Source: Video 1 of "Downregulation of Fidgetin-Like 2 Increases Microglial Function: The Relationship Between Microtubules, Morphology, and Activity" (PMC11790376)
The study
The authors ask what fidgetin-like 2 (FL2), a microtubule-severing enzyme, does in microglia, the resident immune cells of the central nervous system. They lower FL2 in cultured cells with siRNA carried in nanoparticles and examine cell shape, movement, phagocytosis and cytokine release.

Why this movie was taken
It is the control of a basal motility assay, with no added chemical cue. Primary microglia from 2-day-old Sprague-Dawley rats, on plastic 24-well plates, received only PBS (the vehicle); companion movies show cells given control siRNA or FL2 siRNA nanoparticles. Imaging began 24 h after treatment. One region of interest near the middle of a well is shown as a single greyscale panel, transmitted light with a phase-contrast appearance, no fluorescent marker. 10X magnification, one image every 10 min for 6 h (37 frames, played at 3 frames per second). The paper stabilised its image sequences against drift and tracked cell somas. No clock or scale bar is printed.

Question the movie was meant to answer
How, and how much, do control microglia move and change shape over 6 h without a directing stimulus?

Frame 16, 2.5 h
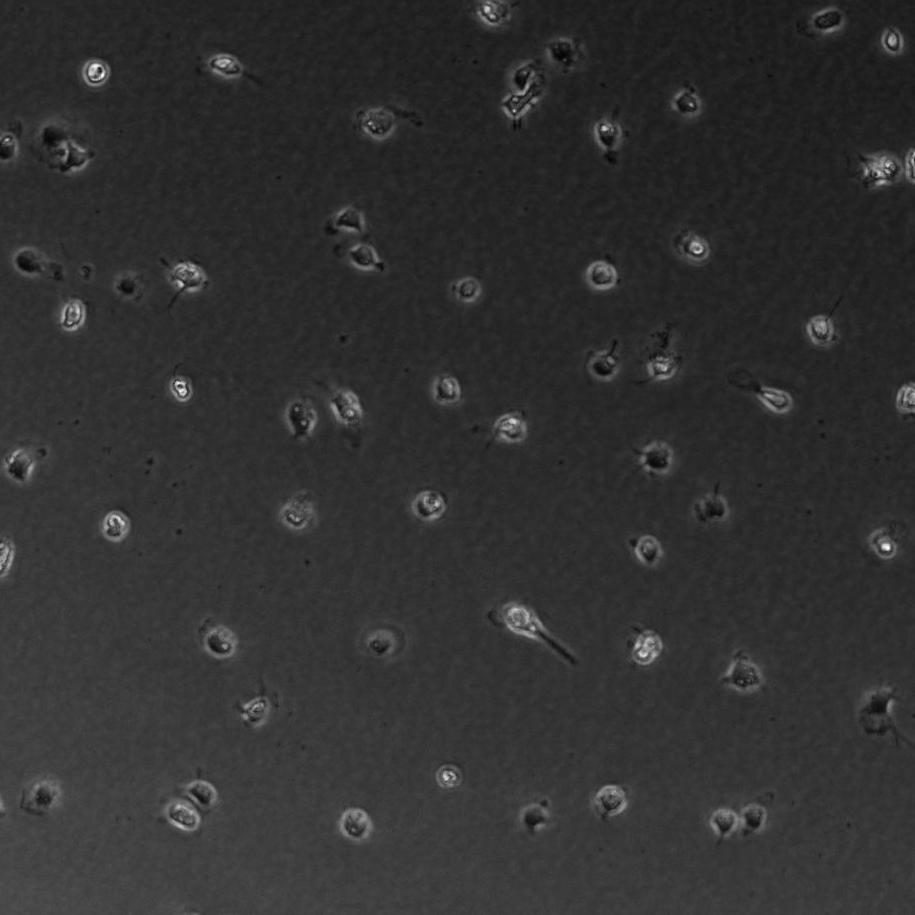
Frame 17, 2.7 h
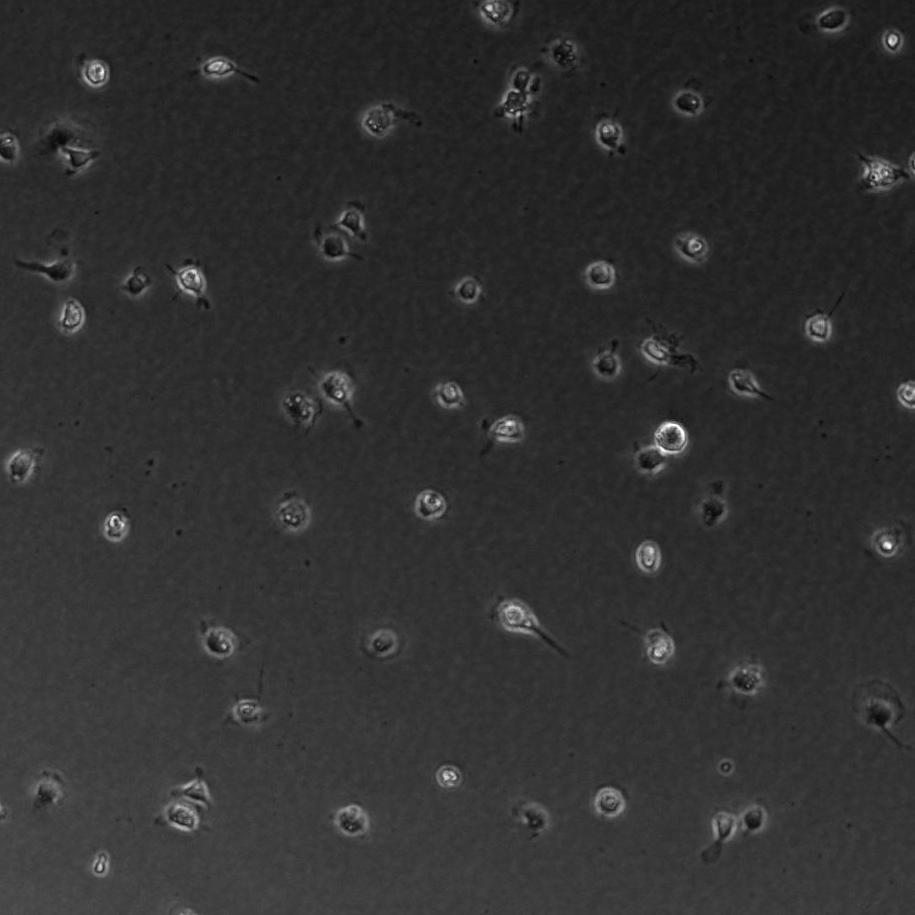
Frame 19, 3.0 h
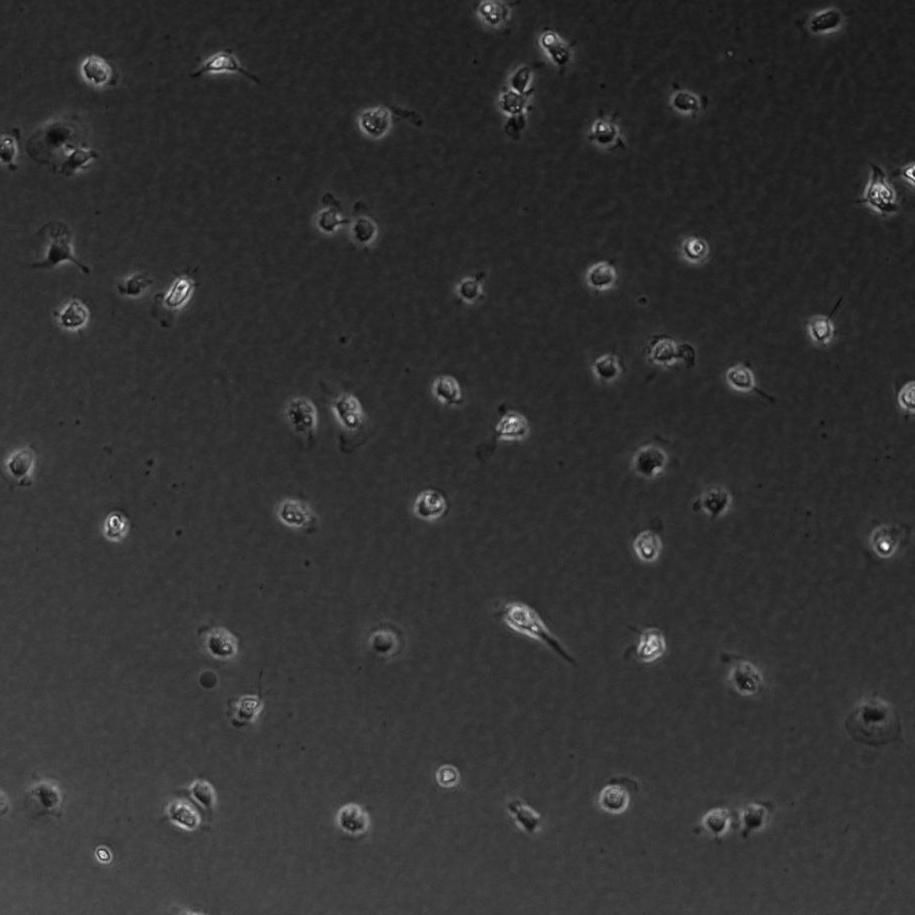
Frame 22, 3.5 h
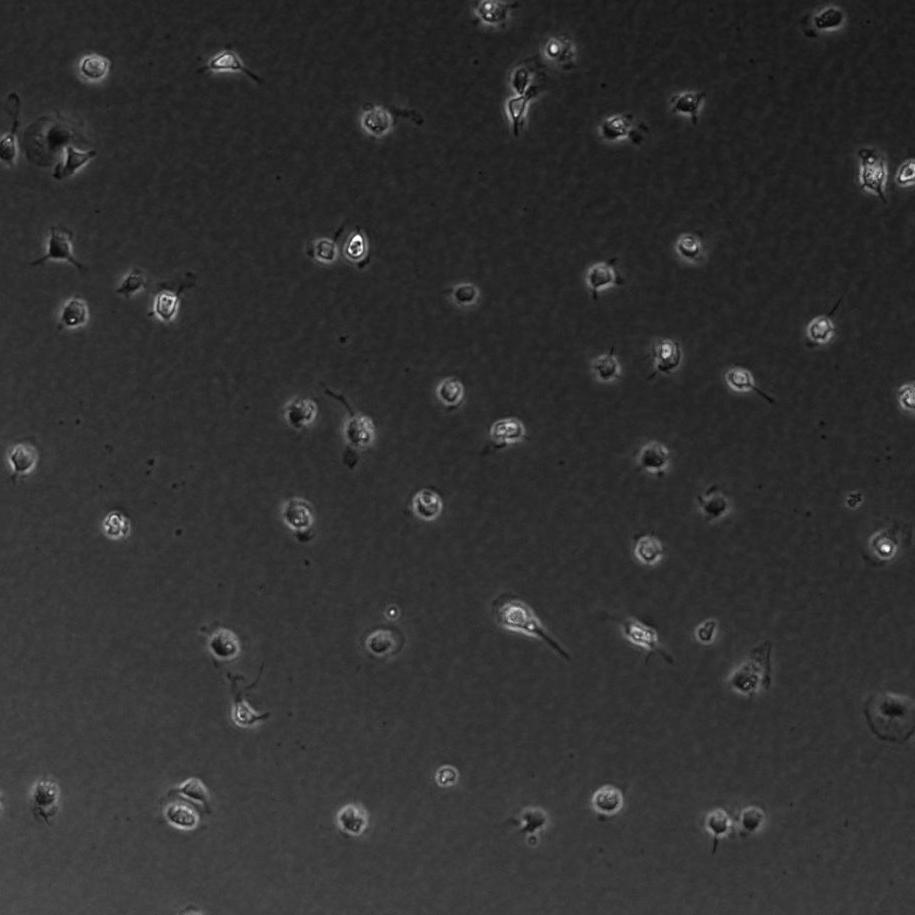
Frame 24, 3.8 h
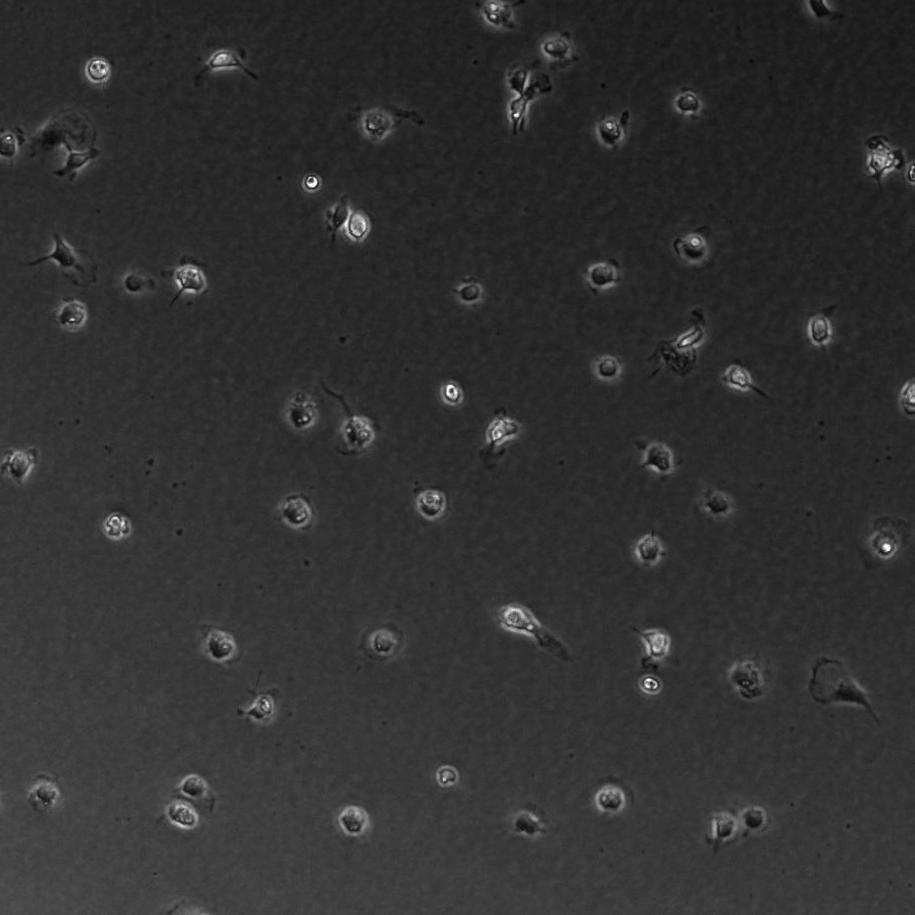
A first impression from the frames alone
Full round trip on one axis that restores both the starting place and the starting polarity. Seen: the cell slides along its thin process by 2.7 h, keeps a straight tail toward the old site for about 2 h, fans out that tail tip at 4.5 h, and is back at its first position by 4.8 h. It then again carries a thin process toward the site it left, as at the start, and stays so to 6 h. Inference: the tail may be an anchored track that stores position, with the process left at each end serving as the next front. Long-lived footprints guiding other cell types are known; whether microglia use them is not shown here.

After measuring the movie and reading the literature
Microglia shuttle home along their own tails
When brain immune cells in a dish hop one body-length, they usually hop along a thin process and leave another pointing at the spot they left, and some later hop back along it to almost exactly the same place.

No experiment here tests cause: whether the tail guides the cell, or both follow something on the plastic, cannot be told from these movies.

The round trip itself is real. The cell rests at one site for about 2.3 h with a thin straight process pointing up-left. At 2.5 h a pale fan spreads along that process, and the soma moves 48.5 px along it. It then carries a process pointing back. About 1.7 h later a second fan spreads along that process, and by 4.8 h the cell is back, settling within 1.7 px of its first mean position with a process again towards the site it left. Drift is small and no frames are repeated.

It is not one odd cell. Returns within 10 px occur in 5 of 11, 10 of 17 and 10 of 21 striding tracks in the three movies. Of 23 successive stride pairs, 18 landed within 10 px of the origin against about one expected; these come from 12 tracks, and 17 of the pairs are SiCon. But only 38 of 78 strides had any later return, and most cells with long excursions did not end at their start.

Does the process foretell the next stride? In shuffled, rotated pictures 18 of 19 clear processes did. A ridge detector on all 42 other isolated strides agrees more modestly: 23 pointed forward beforehand (7 expected), and 33 pointed backward afterwards. Two earlier, cruder measures showed no clear forward bias, and the ridge detector was built after them. A process says little about timing: 17% of cells with one left within an hour, against 8% without. Only 7 of 18 tail-directed strides were to a site seen to be vacated, so part of this is ordinary movement along a leading process.

The likely account is that a retained process re-spreads as the next front. A deposited footprint is the main rival, and one SiCon cell that searches its old path with new fans fits it.

The source paper has part of it: it notes back-and-forth movements and Fig. 5A plots out-and-back spokes, but it reads movement as random and, in the passages and figures seen, does not relate processes to strides. Nearest in print is lamella-led stop-and-go movement of rat microglia; footprint oscillation and tail-to-front reversal are known in other cells. What is left as new is the counted, precise return along the process in uncued microglia.

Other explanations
Drift, splice or identity swap: excluded for the target, about 2%; swaps may inflate population return counts.
Ordinary leading process (probe, then move): seen in both clear and automatic scoring, and 11 of the 18 tail-directed strides had no recorded earlier departure from the landing site (earlier history is partly outside the movie). Does not by itself explain exact returns. About 15% as the whole account.
Adhesive footprint, the tail merely lying along it: same geometry predicted and phase contrast cannot see it. In one SiCon cell at (303,318) the process is at times lost and broad new fans search the old path, which favours it; in the target, side lamellae failed and the tail direction won, which does not. About 15% alone; may act together with the tail.
Ordinary rear tail opposite to the next stride: predicts backward; found in 1 of 19 clear cases and 6 of 42 automatic cases, no more than chance. About 2%. After a stride, though, the process is plainly a rear tail (33 of 42).
Random direction with chance return: 0.96 expected, 18 of 23 seen. About 1%.

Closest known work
Nearest: PMC3423073 (opened): cultured rat microglia alternate migratory and immobile, often bipolar, states and always move towards an extended lamella. Same: fan before stride, stop-and-go. Differs: no exact return, no process predicting direction beforehand; bipolar cells did not migrate in 45 min.
PMC8257581 (opened): MDCK cells leave long-lived footprints and oscillate over visited ground. Differs: epithelial cells on patterned fibronectin, memory in the substrate.
PMC3522601 (opened): Schwann-cell somas move along a process; in a few, the trailing tail becomes the new leading process. Differs: cell type, no return-site analysis.
PMC3853476 (opened): microglia reverse in microchannels and oscillate between channels. Differs: confined.
PMC12782555 (opened): a reactive microglial cell moves back and forth between two neuronal somas in a slice. Differs: neurons as targets.
Left as new: counted, precise two-site returns in microglia on plain plastic, with the process pointing along the coming stride.

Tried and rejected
Ray detector for tail angle: caught side lamellae and misread even the target before its first stride (cosine -0.58), so dropped. Wedge darkness: blunted by phase halo and cell elongation; negative before strides. Both are reported as evidence against. First long-track pass broke the target track at the 45 px link limit; replaced by a dedicated track and a 60 px linker. The stride finder requires rest before and after, so crawling cells are left out. The by-eye scorer had already seen the target unrotated. Treatment differences not tested: one movie per group. Searches on retraction fibres, tail re-spreading and microglial oscillation found no paper on tail-predicted returns in microglia; they cover open papers' titles and abstracts only.

